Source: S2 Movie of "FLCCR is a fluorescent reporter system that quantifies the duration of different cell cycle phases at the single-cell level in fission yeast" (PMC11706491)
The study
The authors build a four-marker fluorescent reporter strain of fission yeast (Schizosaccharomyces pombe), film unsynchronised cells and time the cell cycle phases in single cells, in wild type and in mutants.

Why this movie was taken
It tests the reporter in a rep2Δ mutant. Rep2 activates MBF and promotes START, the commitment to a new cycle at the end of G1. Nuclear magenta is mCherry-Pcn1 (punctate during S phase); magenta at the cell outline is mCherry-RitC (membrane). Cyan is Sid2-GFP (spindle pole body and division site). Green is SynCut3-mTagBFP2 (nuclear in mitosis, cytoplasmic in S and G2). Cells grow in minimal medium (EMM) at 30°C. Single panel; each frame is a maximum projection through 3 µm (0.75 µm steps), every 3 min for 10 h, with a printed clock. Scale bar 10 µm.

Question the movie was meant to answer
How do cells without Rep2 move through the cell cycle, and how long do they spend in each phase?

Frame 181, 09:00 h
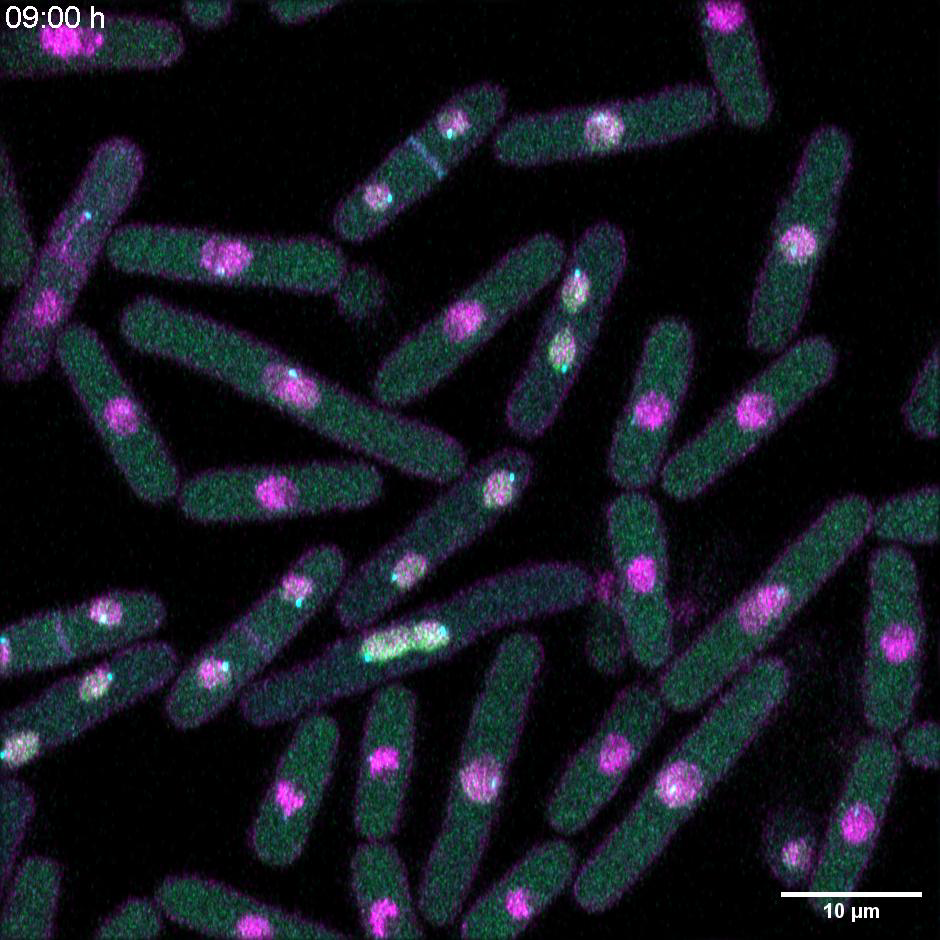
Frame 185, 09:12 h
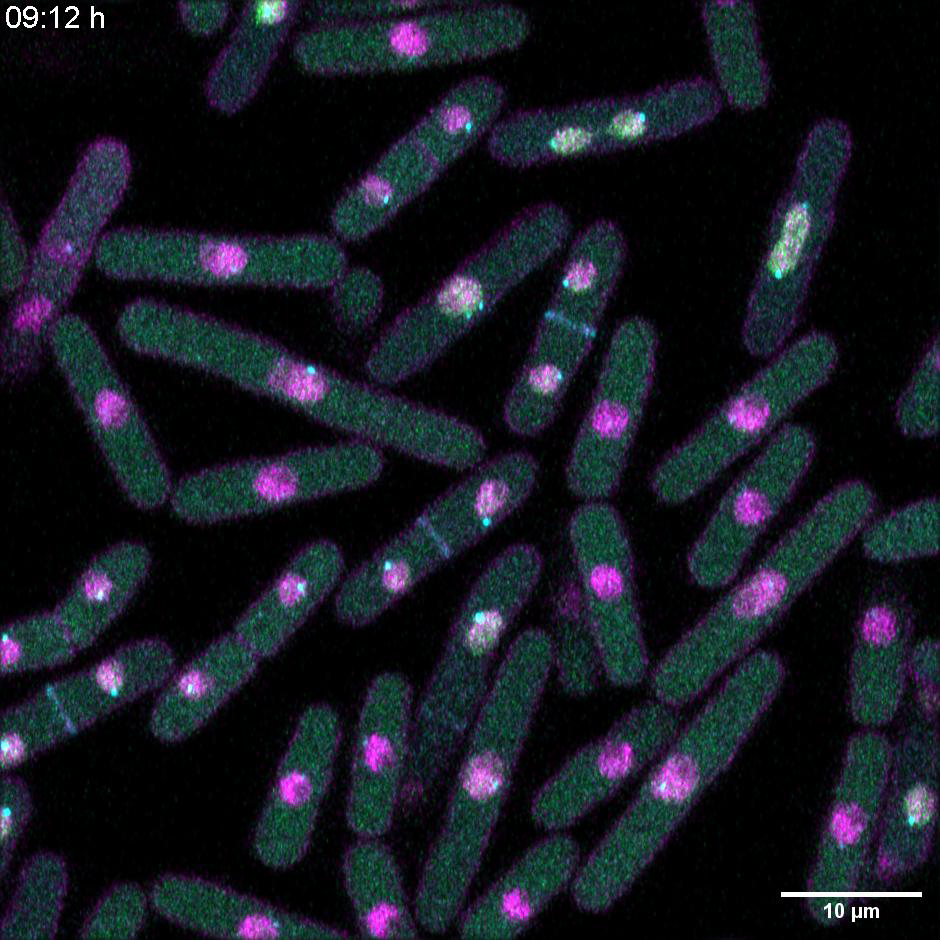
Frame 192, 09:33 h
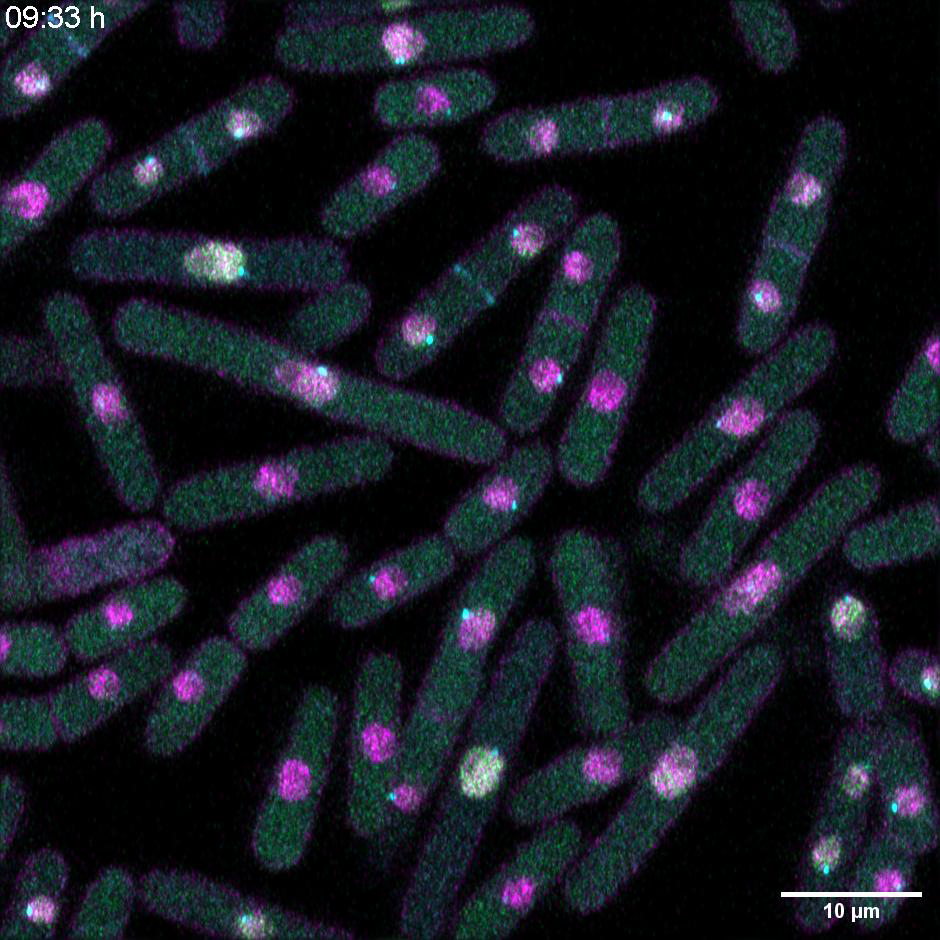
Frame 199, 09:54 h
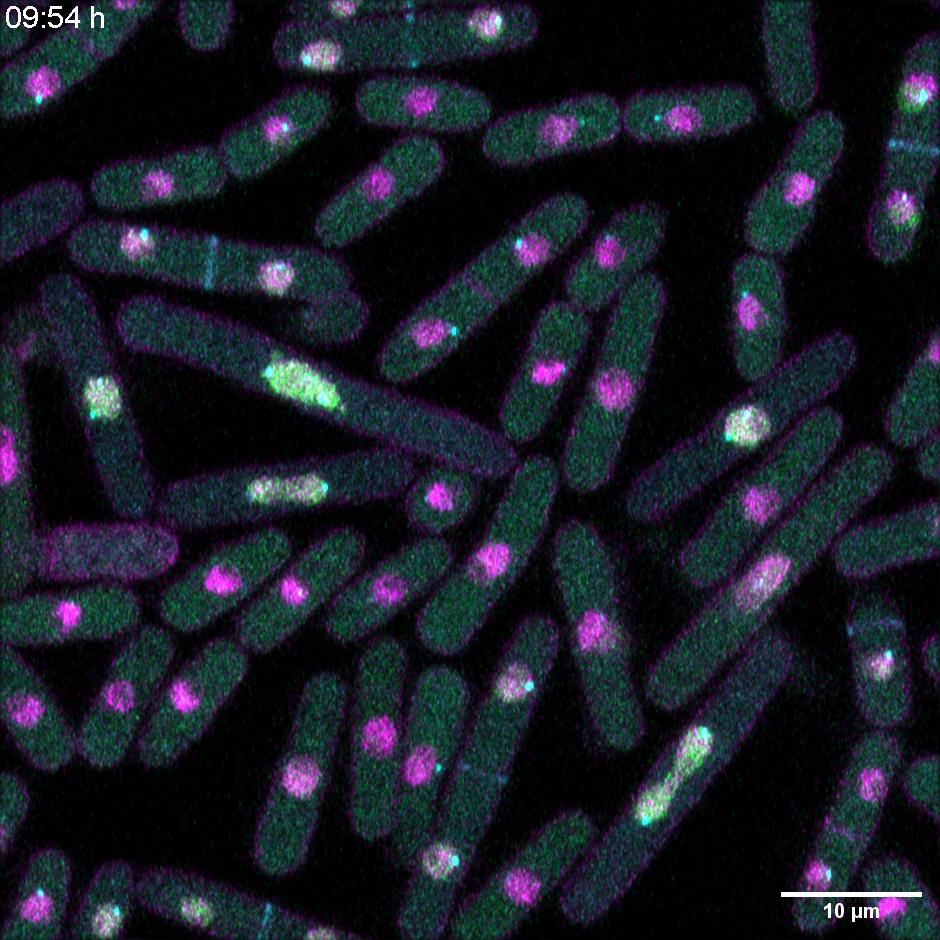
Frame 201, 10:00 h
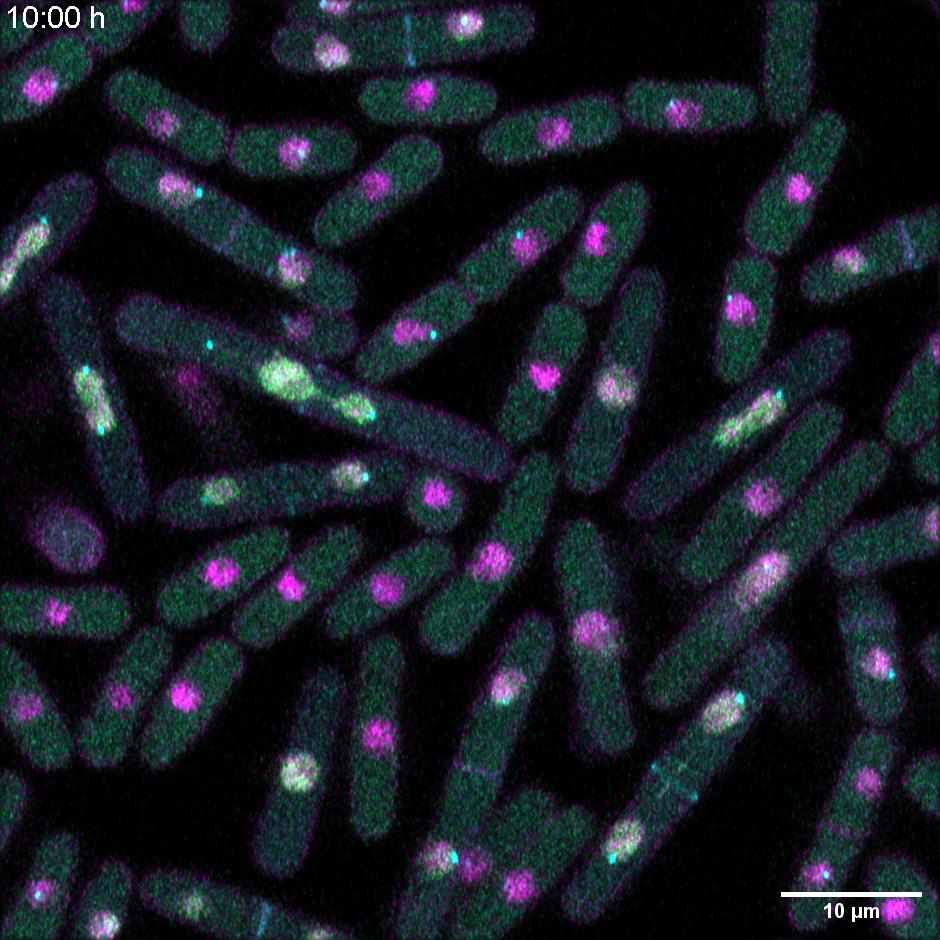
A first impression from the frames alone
A Sid2-marked pole runs about 4 µm ahead of all visible nuclear mass in a late mitosis. Seen: the nucleus is irregular at 09:54, one Sid2 pole draws out a tapered extension at 09:57, and at 10:00 that pole is alone. Two unequal SynCut3 masses remain thinly joined, with the other pole on the smaller mass. Established: SPBs sit in the nuclear envelope during mitosis, so a naked pole implies either a thin envelope tether without chromatin or a detached SPB. Inference: a recoiling extension suggests that attachment between pole and chromatin or envelope gave way under load, rather than ordinary lagging chromosomes. The movie ends before the outcome.

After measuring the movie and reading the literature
Spindle pole outruns nucleus in a sick lineage
In the last frame of the movie, in one very long yeast cell, one spindle pole lies about 4 µm beyond the nuclear material it should be carrying while the nucleus splits unequally; its sister cell had also divided its nuclei abnormally.

The observation holds, for one cell. In fission yeast the spindle poles sit in the nuclear envelope, so the nucleus normally stretches with the spindle (established knowledge). In this long rep2Δ cell both poles lie on the nucleus at 09:54. At 09:57 the upper-left pole leads at the tip of a taper, and at 10:00 it is 3.5-4.2 µm from the nearest nuclear mass, with the poles 12.7 µm apart. The other pole rides on the smaller of two masses (Pcn1 2.7:1). The spot is sharp, traceable and inside the cell. Most nuclear Pcn1, about 97%, remains in the two masses, although a comparison cell shows that focus can change such sums by about 20%, so a small hidden mass remains possible.

Which mechanism is untested: the strain has no envelope, tubulin, kinetochore or DNA marker, and the movie stops at this frame. I lean to a thin envelope tether over a freed pole. The taper reaches the pole at 09:57, and SynCut3 keeps a weak axial peak in the gap at 10:00. Against that, the peak is only about three standard errors and the Pcn1 profile is not clearly peaked. Recoil after something gave way cannot be told from a tube thinning out of sight.

Length alone is an unlikely cause: one similarly long neighbour divides equally in the same frames. The history is more telling. The founder grew very long and divided raggedly, though only mildly unequally and with its poles in place. A daughter re-entered mitosis by 05:06, and one of its two products then held two nuclei, whose origin was out of focus. That sister later put a spindle on one nucleus only, and a nucleus collapsed. Thus 2 of 2 sister mitoses were abnormal, but the bare pole itself occurs in 1 cell. Inherited damage or aneuploidy is an inference.

No comparable pole was found in 3 other movies, by a screen that can miss cases and without counting mitoses. A link to Rep2 is not shown.

Fig 2, S2 Fig and the passages read do not report it; other figures were not opened. One-sided tethers and badly anchored poles are known (PMC1993828; PMC5981266), as are large-and-small divisions (PMC4813296). This is a single new example of a known kind of failure.

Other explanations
1. Pole detached from the envelope but still pushed by the spindle, about 30%. For: the taper disappears within one frame and the pole looks bare. Against: weak axial SynCut3 signal. Outward motion shows that it is probably still on the spindle, but does not show attachment to the envelope.
2. Attachment gave way under load and the extension recoiled (first reader): cannot tell. The taper shortens between 200 and 201, but thinning of a tube below detection looks the same. It overlaps rival 1.
3. Small nuclear mass outside the 3 µm stack, about 10%. Against: 97% of Pcn1 is kept and the pole is in focus; but focus noise is about 20%.
4. Sid2 aggregate or another cell's pole, under 3%: the track is continuous from the duplicated poles.
5. Cell length alone: 1 similarly long neighbour divides equally with both poles on the masses. One comparison cell only.
6. Caused by loss of Rep2: untested. Seen in one lineage; rep2Δ mitoses were not counted against wild type.
7. Supernumerary pole: extra Sid2 peaks over the nucleus in frames 197-199. Could be saturation or unmixing error; not excluded.

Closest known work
Nearest: PMC1993828 (opened by keyword), which catalogues abnormal mitoses (cut11-2, msd1 null, mia1 overexpression, laser cuts) in which one spindle end, with no SPB or badly anchored to it, draws out a single thin nuclear tether. Same: one-sided failure of the nucleus to deform with the spindle. Differs: here the outlying end carries Sid2, and the strain is rep2Δ.
PMC5981266 (opened by keyword): review reporting partly detached mother SPB in cut11 mutants. Same: poor pole anchoring. Differs: conditional anchoring mutant.
PMC4813296 (opened by keyword): Cutin-1 blocks envelope expansion, giving cut and large-and-small-daughter divisions. Same: unequal nuclei. Differs: lipid-synthesis inhibitor, no bare pole in the passages read.
PMC12871194 (opened; keyword search returned no match). PMC1931489: listing only, merotelic missegregation.
Left as new: only one example in a rep2Δ reporter strain, with its lineage history. The search covered open-access papers and is not exhaustive.

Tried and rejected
Screen of Sid2 spots far from nuclei: 1841, 1394, 548 and 1426 spots in main, wild type, cdc25-22 and sty1Δ. Isolated outliers numbered 47, 46 and 8 in the first three, of which 45, 45 and 8 were viewed; these were rings, out-of-focus or edge cells, or the lineage's sister cell. Short-gap outliers numbered 11, 9, 0 and 2. The 17 sty1Δ spots beyond 3 µm were not viewed. Against the screen: the focal pole scored only 1.9 µm because an out-of-focus neighbouring nucleus was nearer, so similar cases could be missed.
Checked and rejected as cases: corner cell, frames 14-22; overlapping cell, frames 161-162; the aunt cell at the left edge is cut by the frame. The sister is not a bare-pole case in anaphase: its poles were at most 0.52 µm from a mass in frames 164-172, counting the fragment; the 2.08 µm at frame 173 is after the fragment is no longer detected. Ploidy was not estimated, as channels saturate. Automatic cell lengths failed.

